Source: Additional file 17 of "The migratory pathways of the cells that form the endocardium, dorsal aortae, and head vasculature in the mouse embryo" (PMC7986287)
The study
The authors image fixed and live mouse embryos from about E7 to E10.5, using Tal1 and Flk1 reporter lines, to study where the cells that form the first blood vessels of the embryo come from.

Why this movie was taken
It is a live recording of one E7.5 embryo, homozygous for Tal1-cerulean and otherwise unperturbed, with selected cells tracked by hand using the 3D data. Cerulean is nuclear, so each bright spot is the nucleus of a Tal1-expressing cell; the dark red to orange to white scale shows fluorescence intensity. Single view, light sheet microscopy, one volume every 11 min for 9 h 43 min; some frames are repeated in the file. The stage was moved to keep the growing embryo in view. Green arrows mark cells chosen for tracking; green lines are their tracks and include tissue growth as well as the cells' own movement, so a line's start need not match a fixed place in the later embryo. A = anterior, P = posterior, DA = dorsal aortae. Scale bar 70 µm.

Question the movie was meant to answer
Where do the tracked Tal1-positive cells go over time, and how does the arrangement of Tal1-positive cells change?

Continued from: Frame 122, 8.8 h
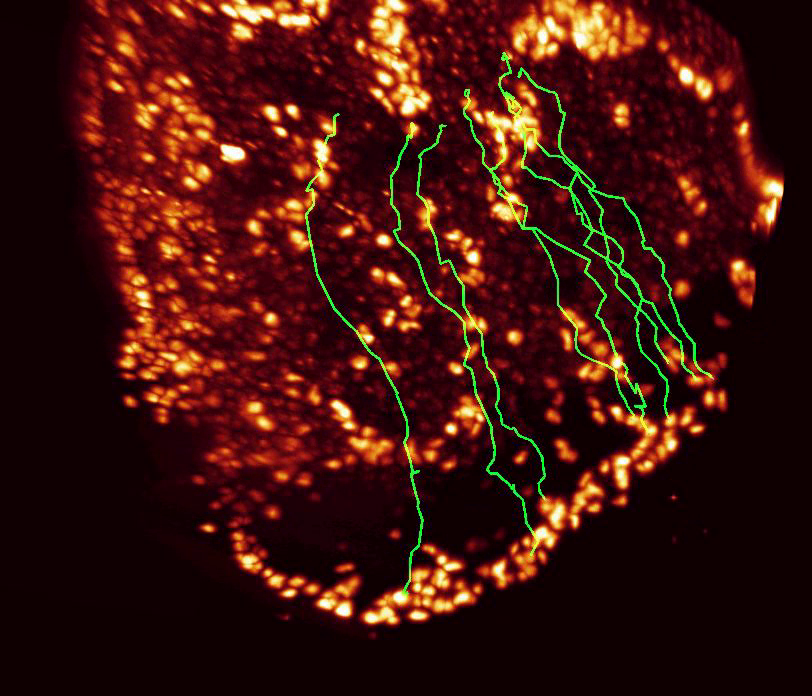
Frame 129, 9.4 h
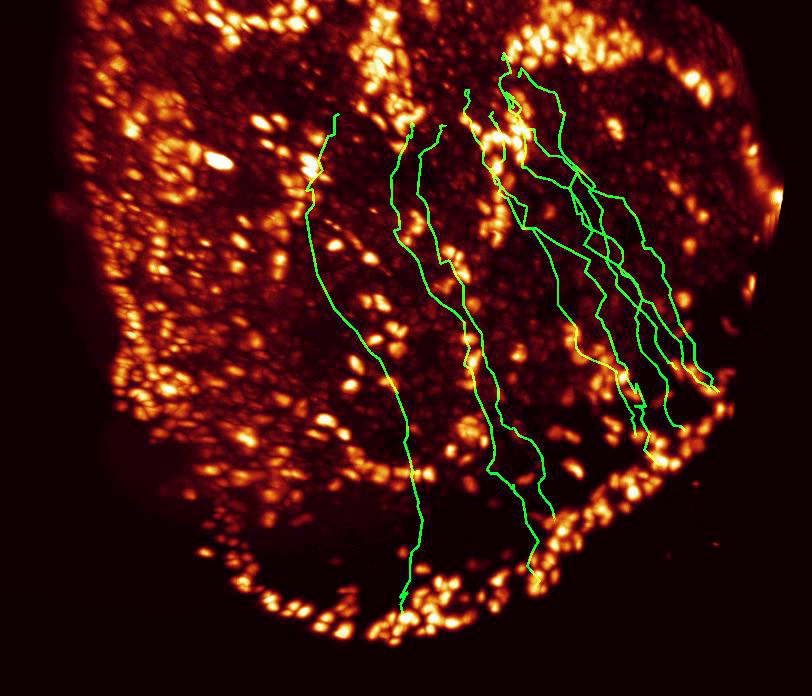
The angioblasts are tightening the distal-posterior cord, while the distal cord stays segmented. Posteriorly, the nuclei that had loosened by 8.8 h now form a compact, nearly unbroken strand. One marked cell that hung at its inner face moves in among the cord nuclei from about 9.2 h. Its close neighbour barely advances and stays inside, while another marked cell veers posteriorly along the cord, so recruitment still differs cell by cell.

The break beside the anterior file persists, and by 9.4 h a second one opens just anterior to the second recruit, leaving that cell at the end of its segment. Local clustering or tension probably parts weak contacts here; reporter-negative cells could still bridge the gaps. The follower keeps to the inner face.

At the dense edge, nuclei line up into a straighter row as the arc to the neighbouring cluster opens again. Cord and edge shift distally together, largely in the last step, suggesting growth or embryo movement. No lumen is visible.

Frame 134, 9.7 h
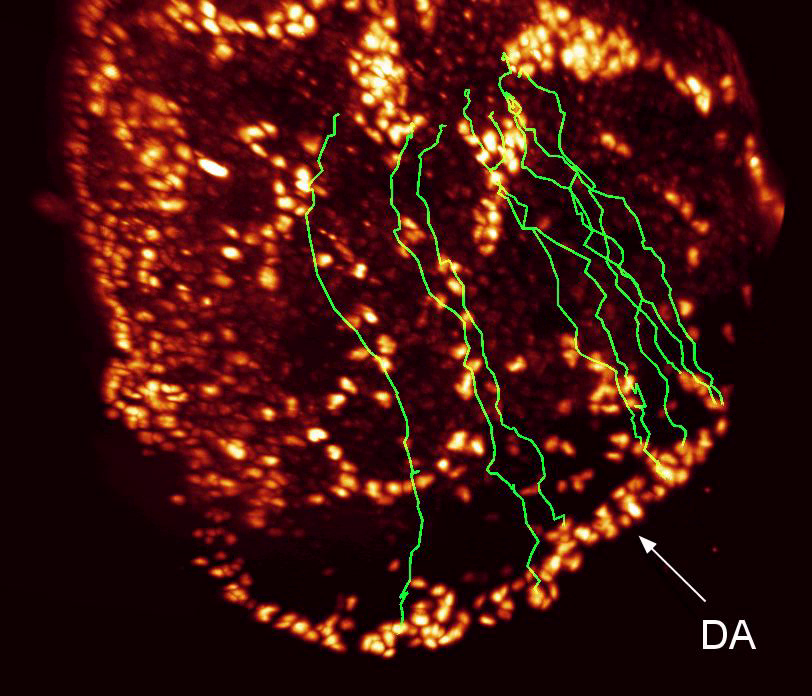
By the end of the recording, the angioblasts have assembled a near-continuous strand of Tal1-positive nuclei along the distal-posterior rim, where the authors point their dorsal aorta label. In another recording of this embryo they outline the whole distal cord as dorsal aorta, so its distal segments, still parted by narrow breaks, belong to the same forming vessel. The follower makes a short posterior turn along the cord's inner face, then a distal step toward it, suggesting sliding on the forming vessel.

The two anterior recruits stay in the cord. Of the posterior tracked cells, one lies among the cord's nuclei and two at its inner face. The most posterior marked cell and both daughters of the marked cell that divided end in a separate row, roughly 25–50 µm from the cord across a Tal1-poor space, with single spaced nuclei joining the row to the cord's posterior end.

Cells that began near the dense proximal edge therefore contribute to embryonic vessel formation, through progressive recruitment and probably migration and adhesion, with growth or embryo movement supplying much of the net path. Not every tracked cell is clearly incorporated.

At the dense edge, the arc to the neighbouring cluster reconnects, so contacts there stay changeable. Nuclear cerulean still cannot establish a lumen or endothelial junctions.

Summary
Vasculogenesis builds vessels from single mesodermal progenitors that spread, meet and cohere. In this embryo, Tal1 reports blood and endothelial progenitors together. At 0 h they crowd the proximal, probably yolk-sac, domain, with scattered nuclei distally; one of these divides at 0.9–1.1 h. By 3.9 h the scattered cells have gathered into a belt, and a Tal1-poor gap has widened behind it. By 4.6 h the belt is a narrow cord along the distal and posterior rim, and one tracked cell has divided. From 5.2 to 6.3 h, marked cells from the border of the dense domain join the cord, sometimes along short chains of nuclei, and at 5.3 h a loose cell in the gap divides. From 6.8 to 8.3 h, recruitment continues posteriorly while recruits shift within the cord and the most posterior tracked cells stay in a separate row. By 9.7 h the posterior arm is nearly continuous, although more anterior segments still have breaks; the authors outline this whole cord as dorsal aorta in another recording of the embryo. Growth and embryo movement carry all the cells distally; unequal paths indicate additional individual movement, probably active migration with changing adhesion. No lumen can be seen.

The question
The movie answers this partly. Rearrangement is clear: scattered nuclei at 0 h become a belt at 3.9–4.6 h and a largely continuous cord by 6.3–9.7 h, separated from the dense domain. Seven cells are marked at the start, an eighth is tracked from about 1.5 h, and one division brings the tracks to nine. The two anterior recruits enter the cord by 5.7 and 6.3 h and remain there. Their follower reaches its inner face at 8.3 h. Posteriorly, one tracked cell ends among the cord nuclei, two at its inner face, and three, including both sisters, in a nearby row not clearly incorporated. Thus some border cells contribute to embryonic vessels, which fits lineage evidence that angioblasts from extraembryonic mesoderm bordering the blood islands enter the embryo before circulation (reviewed in PMC5400512). Not all cells go this way: in another recording of this embryo, the authors track both daughters of the 5.3 h division back toward the yolk sac. Hand-picked tracks from one embryo cannot give proportions, separate migration fully from growth, or establish final fate.

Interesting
1. The dense proximal domain itself becomes patterned: nearly confluent Tal1 signal at 0 h resolves into bright clusters among dim nuclei by 8.3–9.7 h. The most proximal clusters might belong to the blood islands, which the authors label as a proximal band at E8; the more distal ones could be strands of yolk-sac endothelium, with Tal1 falling or cells thinning elsewhere. I am confident of the pattern but not its meaning, since growth and depth also affect brightness. Staining for Gata1, Runx1 and VE-cadherin after imaging would test it.

2. Breaks in the distal cord close, reopen and change sides (8.3–9.4 h). Nascent vessels may remodel weak contacts under tension. I am moderately sure the nuclei separate; reporter-negative cells may bridge them. A membrane reporter, VE-cadherin imaging and laser cuts would test continuity and tension.

3. Neighbouring border cells differ in recruitment, and some advance in chains. Leaders might guide followers, or cells may share a permissive path. I am fairly sure of the differences, but guidance is speculative. Subtracting local tissue motion, imaging protrusions, and ablating leaders or inhibiting VEGF signalling would distinguish these possibilities.

